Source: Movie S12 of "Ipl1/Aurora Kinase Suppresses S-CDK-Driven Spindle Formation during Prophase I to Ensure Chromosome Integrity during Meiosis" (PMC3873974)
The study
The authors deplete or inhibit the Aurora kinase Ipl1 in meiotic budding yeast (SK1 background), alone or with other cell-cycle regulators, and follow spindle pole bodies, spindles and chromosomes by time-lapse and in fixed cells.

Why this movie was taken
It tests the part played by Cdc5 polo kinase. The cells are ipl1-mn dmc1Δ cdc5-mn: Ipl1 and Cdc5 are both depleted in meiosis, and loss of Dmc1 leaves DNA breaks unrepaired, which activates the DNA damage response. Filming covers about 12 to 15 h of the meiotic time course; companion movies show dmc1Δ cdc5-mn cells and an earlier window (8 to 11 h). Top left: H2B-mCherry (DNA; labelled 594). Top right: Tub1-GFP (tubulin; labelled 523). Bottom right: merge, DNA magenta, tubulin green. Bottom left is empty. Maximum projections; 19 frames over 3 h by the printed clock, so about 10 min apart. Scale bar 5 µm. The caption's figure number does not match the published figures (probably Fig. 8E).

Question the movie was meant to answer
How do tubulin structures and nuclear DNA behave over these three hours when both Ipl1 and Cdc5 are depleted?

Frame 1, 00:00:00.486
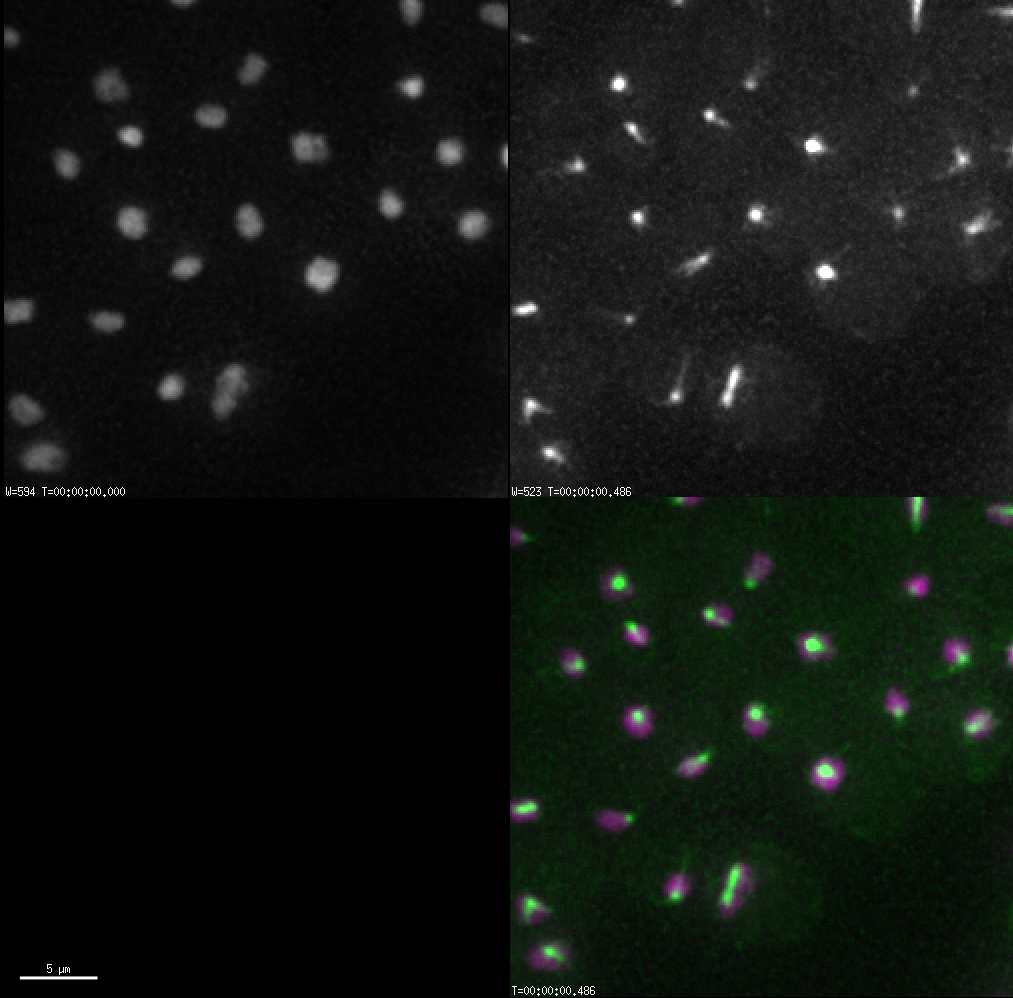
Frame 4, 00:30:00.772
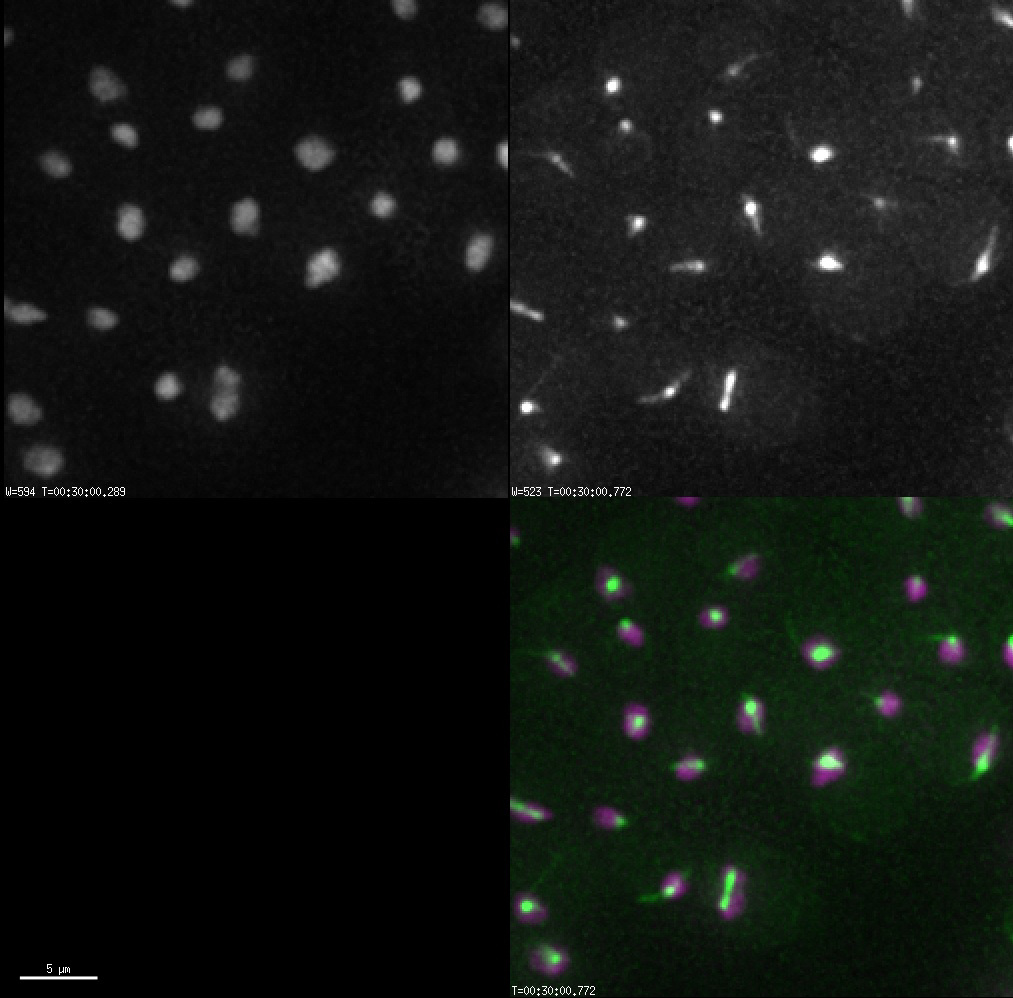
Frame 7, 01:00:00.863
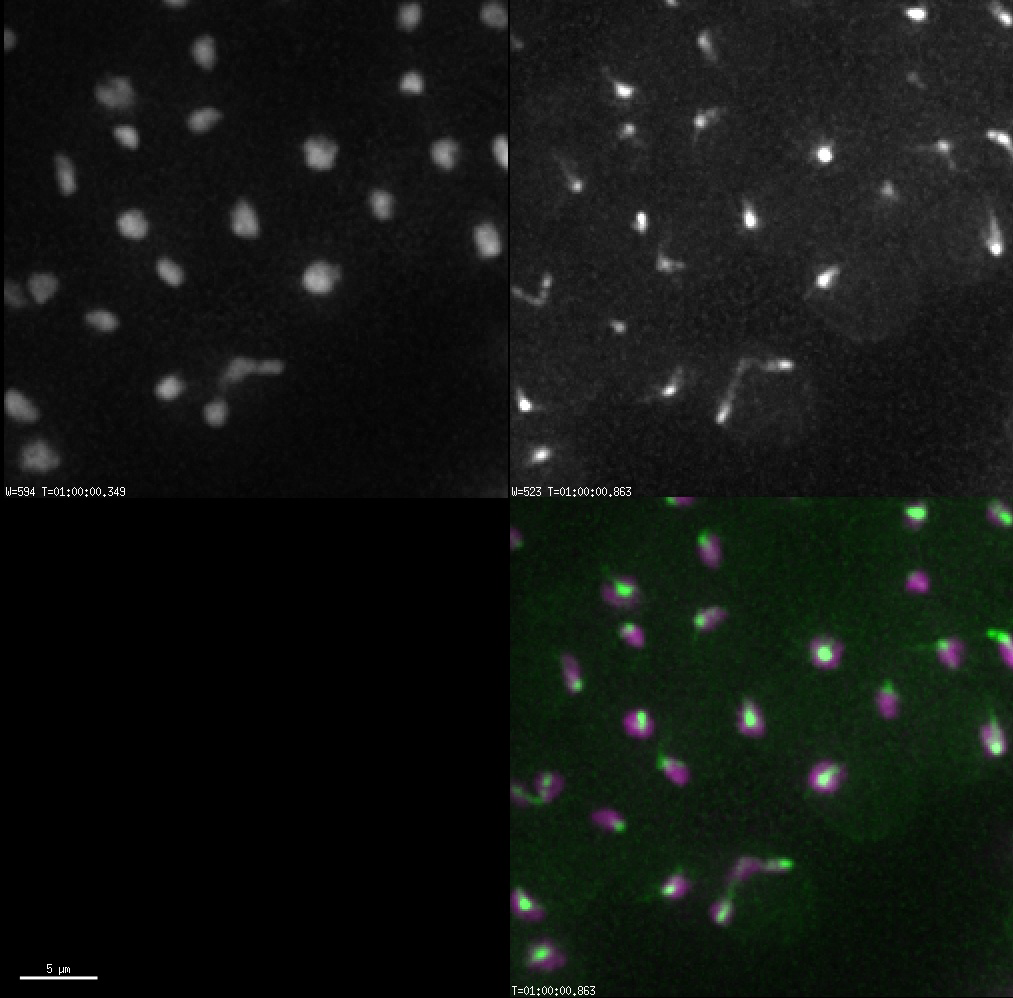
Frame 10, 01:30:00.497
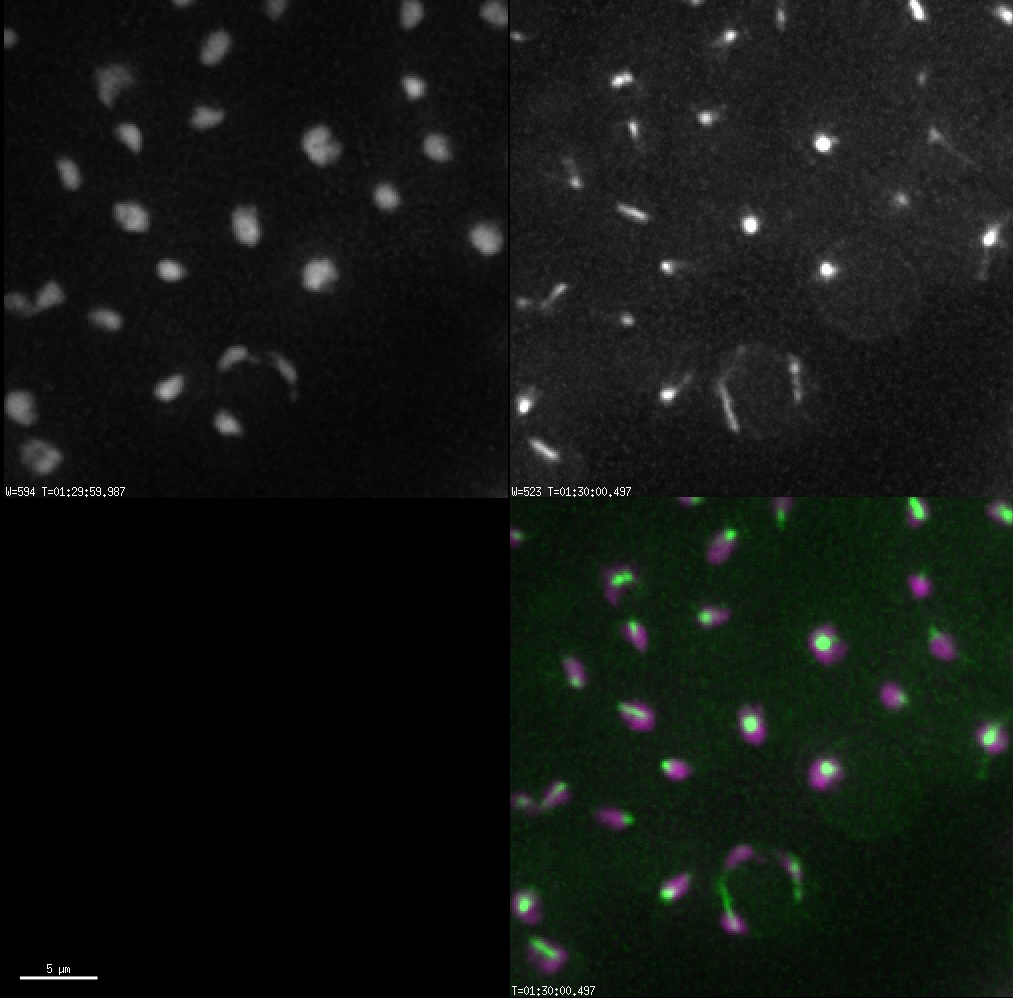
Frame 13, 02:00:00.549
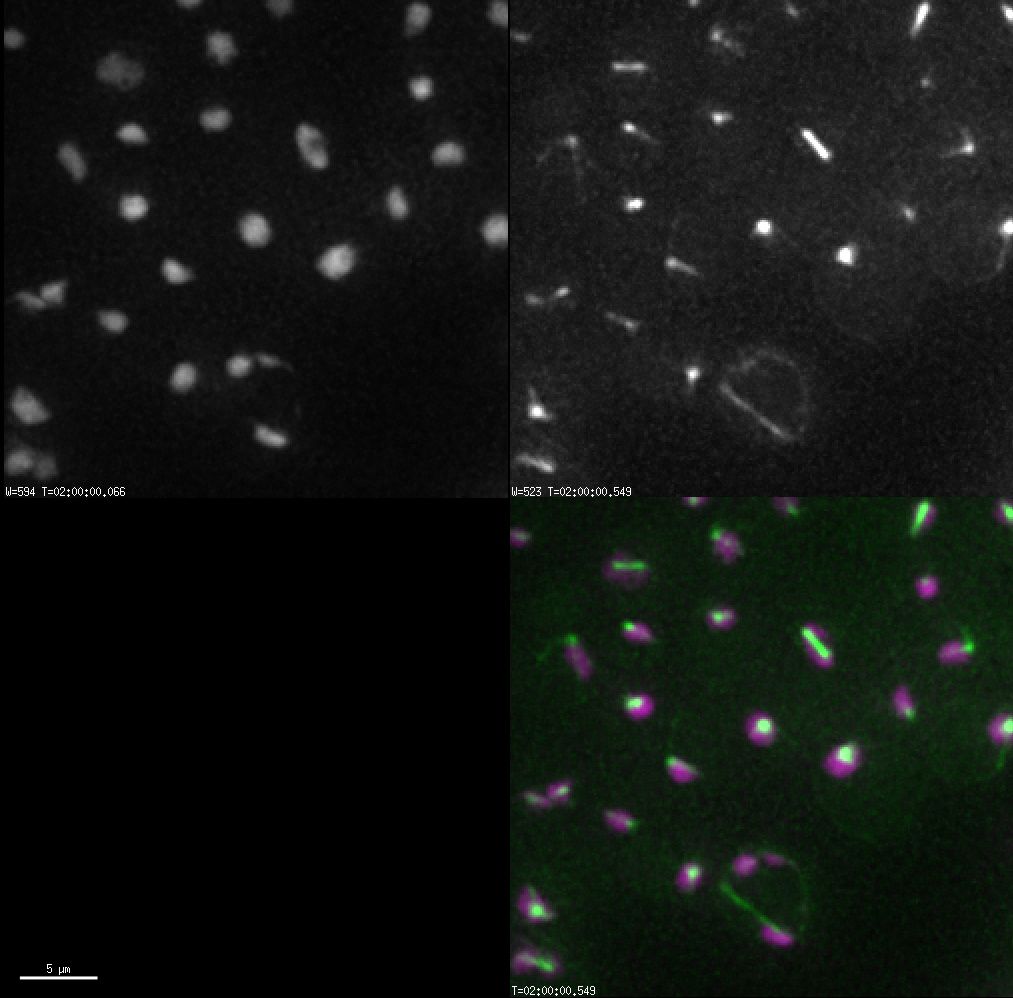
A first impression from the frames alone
The spindle splays into a V before the chromosomes part, so an extra pole or split pole may precede the unequal division. Seen: at 00:30 the first nucleus holds a straight bar. At 00:40 its Tub1-GFP splays into two strands on a still single DNA mass. At 00:50 it elongates, at 01:00 it is bent, and by 01:10 H2B-mCherry lies at both ends and at the bend. The left-edge array also becomes elbowed as its DNA parts. Known: SPBs normally reduplicate only after meiosis I. Inference: a pole may split or detach before or at anaphase onset in the absence of Ipl1 and Cdc5, which would explain three-way partition better than a two-pole spindle that simply buckled. The splay could also be half-spindles sliding apart, or a cytoplasmic bundle lying alongside.

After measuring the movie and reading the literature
Three-cornered spindle on undivided DNA in Aurora-depleted yeast
In one yeast cell lacking the kinases Ipl1 and Cdc5, the spindle shows three corners in a single frame while the DNA is still one mass, twenty to thirty minutes before the DNA lies in three lumps; the paper already calls such spindles multipolar, and whether the third corner is a real pole was not tested.

Said first: whether the third corner is a spindle pole, and whether it causes the three-way split, is untested. The strain entries list no pole marker, there is no z data, and frames are 10 minutes apart.

In meiotic yeast arrested by unrepaired breaks, loss of Ipl1 lets spindles form too early. The first reader saw one such spindle, in a cell also depleted of Cdc5, splay into a V before its DNA parted, and suggested an extra or split pole.

The splay is real in 1 of the 2 nuclei named. Over frames 1-4 the main spindle is a straight bar; at frame 5 it widens and resolves into two strands about 0.6 µm apart. In shape it is a small closed triangle: three tubulin maxima with sides of 0.7, 1.3 and 1.7 µm, all over one DNA mass and far above local noise. Ten minutes later it elongates, and by frames 7-8 the DNA shows three maxima, at both ends and at the bend. The left-edge nucleus contradicts the order: its DNA is two-lobed at frame 6 and its array elbowed only at frame 7, and it is cut by the border.

Similar shapes appear in 3 of 5 other movies, one nucleus each. In S13, same genotype, a V on undivided DNA returns to a bar, then forks again over already lumpy DNA before several masses form. In ipl1-mn dmc1Δ a triangle appears in S7, and a fork in S8 that is followed by two lobes, not three. In dmc1Δ cdc5-mn with Ipl1 present, the four frames viewed show only dots or short stubs, though faint irregular hits there were not all inspected. This suggests the shape goes with Ipl1 loss and does not need Cdc5 depletion.

The best reading of the shape is a multipolar spindle. The stronger claim, that a third pole sets up three-way partition, has one clean case and evidence against it: the bend is the dimmest part of the array in frames 7-8, the third corner is the weakest, and neither the first S13 V nor the S8 fork led directly to a three-way split. A bent two-pole spindle with lagging DNA fits that part at least as well.

The authors know the phenotype. Fig. 5B shows a triangular array on one nucleus labelled multipolar spindle; Fig. 8I,J counts multiple SPBs/spindles; Movie S13 is captioned as multipolar spindles with nuclear separation in this genotype. Their Discussion raises Ipl1-dependent pole cohesion, the title claim of Shirk et al. 2011, which I could not open. All that is left as new is the order, in one cell, so interest is low.

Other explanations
1. Two-pole spindle whose microtubule bundles splay apart (half-spindles sliding or unbundling), about 23%. For: the third corner is the weakest (135 against 188 and 225) and the gap is only about 0.7 µm; later the array is brightest at two ends. Against: three corners with a connected short side, and the S13 and S7 shapes open wider.
2. Cytoplasmic (astral) bundle or short array lying over the spindle in projection, about 12%. For: maximum projection (Methods); a neighbouring nucleus carries an astral tail. Against: the second strand rejoins the main bar and stays over the DNA. No z data to exclude it.
3. Elongating two-pole spindle bent by nuclear or cell confinement, with lagging DNA at the bend. A rival for the BEND and three-way partition (about 55% for that part), not for the splay before elongation. For: dim bend, straight arms, and arrays that later trace a polygon or ring; without Dmc1, unlinked homologues can scatter or lag (established knowledge). Against: DNA at the bend is a compact mass, not just a thread.
4. Noise, drift or compression, below 5%.

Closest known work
Nearest opened: PMC3873974 (source). Same: triangular 'multipolar spindle' on one nucleus in dmc1Δ ipl1-md (Fig. 5B) and 'multipolar spindles' with nuclear separation in this genotype (S13). Left as new: only the order, splay first and three-way parting after, in 1 cell.
PMC5733479 (review, opened by passages): summarises that Ipl1 loss allows spindle assembly already in prophase (Shirk 2011, Kim 2013, Newnham 2013); the passages read say nothing of three-way DNA partition.
PMC5266553 (Cdc14 and SPB re-duplication, opened by passages): SPBs re-duplicate at the meiosis I to II transition; no Ipl1 test in the passages read.
PMC3166035 (Shirk et al. 2011, Ipl1 necessary for SPB cohesion in budding yeast meiosis; NOT opened, not in the open collection): its title claim is the proposed mechanism; I could not check genotype or live ordering, so it may already contain the order.

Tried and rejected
Automated shape screen for hollow or non-convex arrays: closed loops in elongated objects were 1 of 178 in S12 (the frame-5 triangle), 4 of 288 in S7 and 0 of 46 in S11. Of the S7 loop hits, all four viewed were bent, diffuse, faint or border-text objects; its genuine triangle at frames 5-6 was caught by solidity, not by loop. The solidity criterion also flagged 13 faint objects in S11, so these counts are not used as rates and absence in S11 is not proved. Peak counting for a focus at the bend found only a weak maximum. S10 set aside as noise-limited. Searches for other double-depletion reports found none closer.

